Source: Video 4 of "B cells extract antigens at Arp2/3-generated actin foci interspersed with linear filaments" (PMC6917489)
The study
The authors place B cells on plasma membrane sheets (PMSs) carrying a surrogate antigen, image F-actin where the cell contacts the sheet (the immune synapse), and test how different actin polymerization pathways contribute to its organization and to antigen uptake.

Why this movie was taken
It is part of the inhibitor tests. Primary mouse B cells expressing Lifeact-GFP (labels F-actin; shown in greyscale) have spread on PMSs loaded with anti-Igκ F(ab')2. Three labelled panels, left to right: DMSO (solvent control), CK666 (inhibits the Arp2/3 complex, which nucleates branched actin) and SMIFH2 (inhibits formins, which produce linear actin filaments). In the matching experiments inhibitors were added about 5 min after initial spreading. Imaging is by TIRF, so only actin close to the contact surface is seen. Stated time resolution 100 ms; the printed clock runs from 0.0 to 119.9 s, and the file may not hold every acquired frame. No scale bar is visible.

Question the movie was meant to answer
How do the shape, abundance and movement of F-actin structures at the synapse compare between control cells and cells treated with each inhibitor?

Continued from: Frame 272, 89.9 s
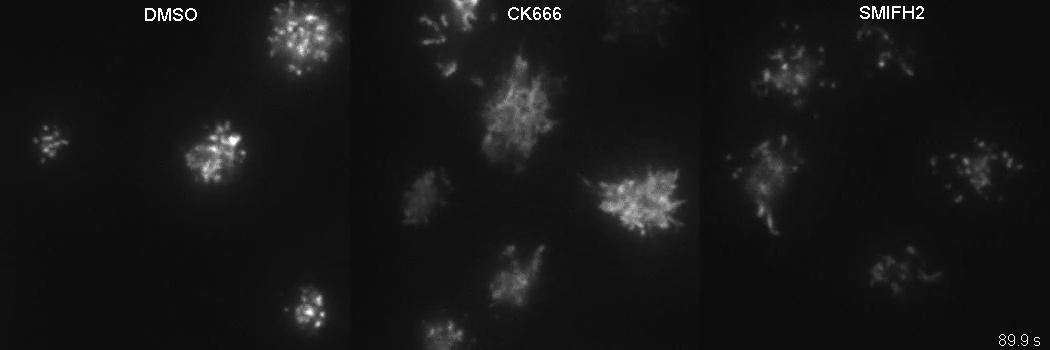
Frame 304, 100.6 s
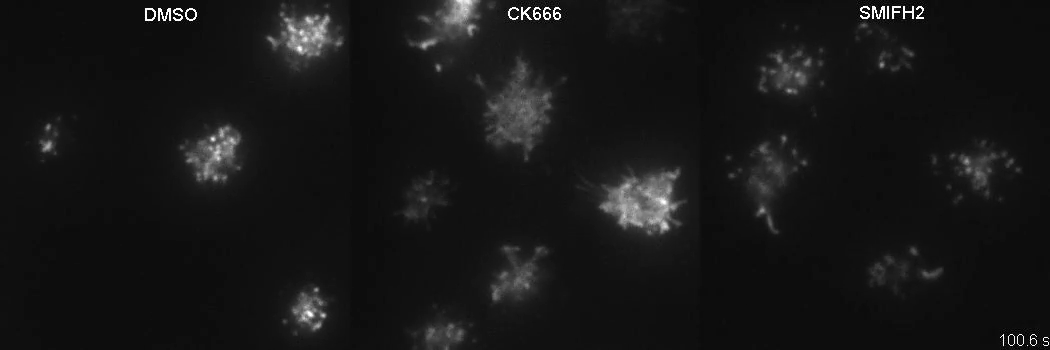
The Arp2/3-inhibited B cells now consolidate some linear actin into larger assemblies while renewing spikes elsewhere. The upper neighbour's visible contact keeps spreading, and its separate rods give way to a longer, thicker process continuous with its body by the end, probably through bundling and formin elongation, although membrane settling onto the sheet could also join them. The large spiky cell puts out a lower spike by about 92 s that outlasts a rimmed loop beside it. That loop blends into the contact after about 95 s, and the straight interior bundles give way to finer mesh with short radial spikes. The brightest cell fills its ragged margin into a denser network, then concentrates actin in a focus from about 99 s, perhaps by myosin contraction. The neighbour below broadens its arm tips.

Among controls, the central cell's edge focus disperses into puncta, the smallest thins to a short row, and the uppermost gains short edge streaks. With formins inhibited, the lowest cell's marginal ribbon dims, then brightens sharply into a curved bar by the end, further evidence of residual remodelling; the long process persists and its bent base becomes continuous again.

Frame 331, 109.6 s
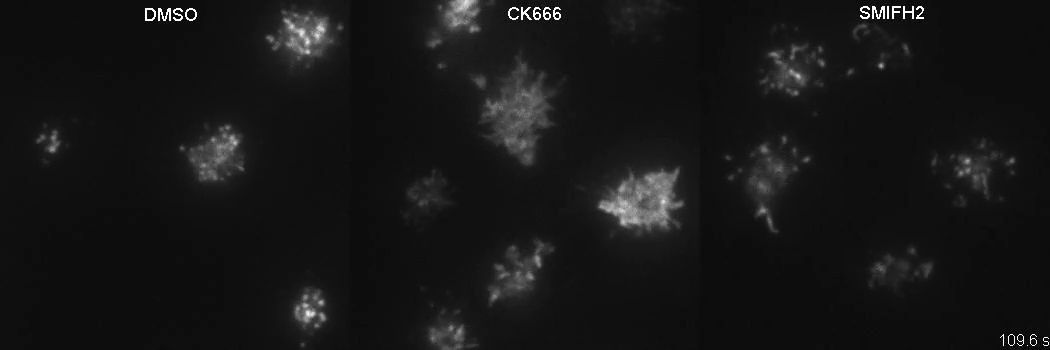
The large Arp2/3-inhibited spiky cell now turns a linear protrusion into a broad one. Its lower spike thickens and blunts by about 104 s, then its base widens over several seconds until a mesh-filled wedge with a rounded tip joins the contact. The spike may have guided membrane spreading, with formin-built filaments or residual branching filling in behind; a fold settling onto the sheet would look similar. The brightest cell keeps its actin focus until about 106 s, then evens out its network, so any contraction there was brief. Its fine side spikes fade while a dense, blunt point persists beside them. The upper neighbour's thick process condenses into a round clump by about 104 s, and this dims after about 107 s, so bundling did not stabilize it. The neighbour below condenses its arms into bright clumps.

Control cells regroup puncta: the central cell's become finer and dimmer, and the smallest cell's row becomes a cluster. With formins inhibited, the lowest cell's curved bar contracts within about four seconds into a compact patch that stays bright, so its actin is reshaped more than lost. The small upper cell gains a curved ribbon that lasts to the end; the long process persists.

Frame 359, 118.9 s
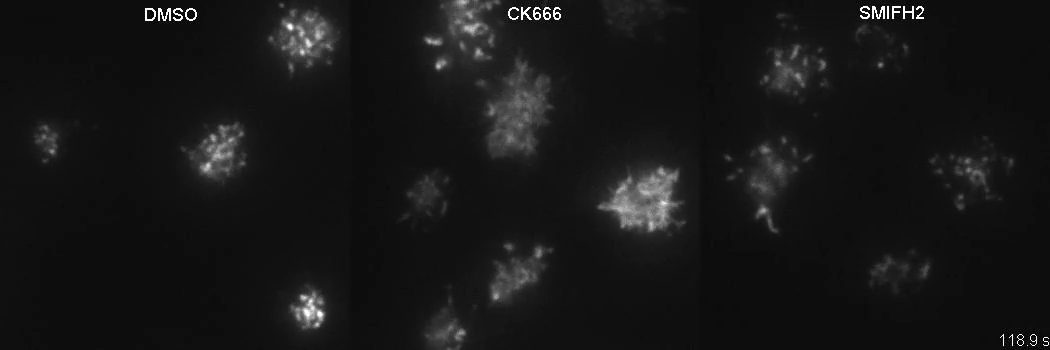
The large Arp2/3-inhibited spiky cell now exchanges its pointed wedge for a broad front, so the wedge was not a lasting protrusion. A rounded, partly rimmed lobe fills in beside the wedge by about 114 s while the tip dims. The tip is gone two seconds later, leaving a blunt, mesh-filled margin. Side spikes shorten, and a small rimmed lobe appears at an upper corner by the end. Formin-built filaments or residual branching may fill spreading membrane here, though a fold settling onto the sheet remains possible. The upper neighbour's remaining clump sharpens into a rod from about 112 s and more streaks and clumps follow, repeating its earlier burst as its contact enlarges again. The brightest cell regains its actin focus from about 111 s and loses it by about 118 s, within a persistent network.

Control cells still regroup puncta. With formins inhibited, the small upper cell's ribbon fades but stays visible beside a steady punctum. The rightmost contact's streaks round into a small ring from about 113.5 s, which is still there at the end with puncta around it; the long process persists. Across two minutes, both inhibited conditions retain dynamic actin, but extended fibrous networks remain most prominent with Arp2/3 blocked.

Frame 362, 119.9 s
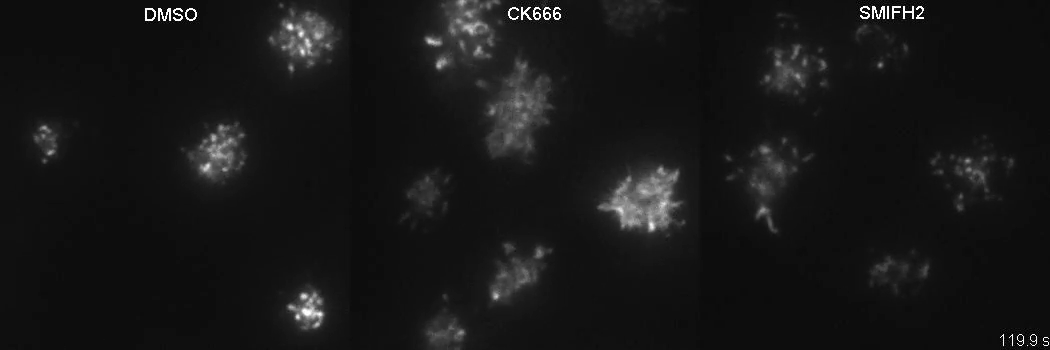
The B cells hold their contact footprints through this last second, and only fine actin structure changes within them, so outline and lobe remodelling takes longer than a second while individual foci change faster. The large Arp2/3-inhibited spiky cell keeps its blunt, mesh-filled lower margin and its small upper-corner lobe, whose rim becomes less distinct. The brightest cell strengthens a compact focus at its lower edge, probably by local assembly or bundling, though closer contact with the sheet would also brighten it in TIRF.

Control cells remain punctate, with the smallest cell's puncta becoming more distinct. With formins inhibited, puncta and the long process persist. That process has lasted the whole movie, bending and parting at its base on the way, so it is slowly remodelled, though Lifeact alone cannot separate stable filaments from continual renewal. Over the whole movie the fluctuating actin pattern loses half its correlation in about 2–3 s in control cells, 3–4 s with Arp2/3 inhibited and 5–14 s with formins inhibited. In these few cells, formin inhibition thus goes with the slowest rearrangement, although filament turnover itself is not measured. The movie gives no evidence on antigen uptake, which is not labelled here.

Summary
These B cells rebuild the actin at their synapses within seconds. Footprints are steadier but not fixed: the central and lowest control contacts hardly change, while the smallest control and the brightest Arp2/3-inhibited contact shrink. From other work, receptor signalling is known to activate Arp2/3, which makes branched networks, and formins elongate linear filaments. Throughout 0–119.9 s, control cells regroup discrete puncta, probably branched patches, with only brief spikes and streaks (12.6, 51.9, 56.6 s).

Arp2/3-inhibited cells keep extensive fibrous networks and repeatedly exchange spikes, bundles and lobes. The brightest cell connects to a compact outlying body (17.6 s), straightens it into a hook (29.6 s), turns that extension into a rimmed lobe (40.6–51.9 s) and reabsorbs it by 62.2 s, after which its contact stays about a quarter to a third smaller. Its larger neighbour broadens a spike into a wedge (109.6 s), then a blunt margin (118.9 s). The upper neighbour loses most of its visible contact by 40.6 s and spreads again from about 85 s.

Formin-inhibited cells mostly show separate puncta, several of which stay in place for most of the movie, yet ribbons recur and one long process lasts throughout. Formin elongation, crosslinking and myosin tension probably shape the fibrous networks, but the movie labels none of these.

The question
The movie answers partly. Shape differs clearly between control and Arp2/3-inhibited cells: segmented actin patches have a median length-to-width ratio of about 1.4–1.6 in controls and 1.7–1.9 with CK666, including a small cell. In other B cells CK666 also gives filopodia-like fibres (PMC6591008). Formin-inhibited cells overlap controls by this measure (1.4–1.7), because puncta coexist with ribbons.

Abundance is only suggestive. Arp2/3-inhibited contacts often look larger and fuller, but Lifeact expression, closeness to the sheet and few cells limit comparison, and no pre-drug frames are shown.

Movement persists in all three, at different paces. The fluctuating actin pattern loses half its correlation in about 2–3 s in four control cells, 3–4 s in five Arp2/3-inhibited cells and 5–14 s in five formin-inhibited cells, although one dim cell of the last group overlaps controls in the first minute. This is one field per condition, and the single Ramos cell per treatment in a companion movie, filmed more coarsely in time, shows no such slowing with SMIFH2. Filament turnover itself is not measured.

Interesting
1. One formin-inhibited cell keeps a long process throughout (0–119.9 s) while nearby cells' ribbons come and go. It is not frozen: its base bends by 12.6 s, loses continuity by 80.6 s and is joined again by 100.6 s. It could be a stabilized bundle, a retraction fibre or continual renewal. Photobleaching it, a membrane label and formin knockdown would help; the last matters because SMIFH2 also inhibits myosins (PMC8121067).

2. Arp2/3-inhibited cells form rounded lobes with actin-rich rims (17.6, 40.6–51.9, 118.9 s). These could be blebs gaining cortex, or folds settling onto the sheet. I am fairly sure of the shapes, unsure of the mechanism. Membrane-labelled 3D imaging, with and without myosin inhibition, could separate these.

3. The Arp2/3-inhibited upper neighbour shows separate rods twice (89.9 and 118.9 s), with a thick process (100.6 s) and its collapse into a clump (109.6 s) between, as its contact grows. The first rods lengthen from spots over a few seconds, which favours elongation. Pulsed formin activation or repeated membrane contact during re-spreading could explain the repeats. With two episodes in a cell cut by the field edge, confidence is low. Longer recordings with formin and membrane markers could test it.

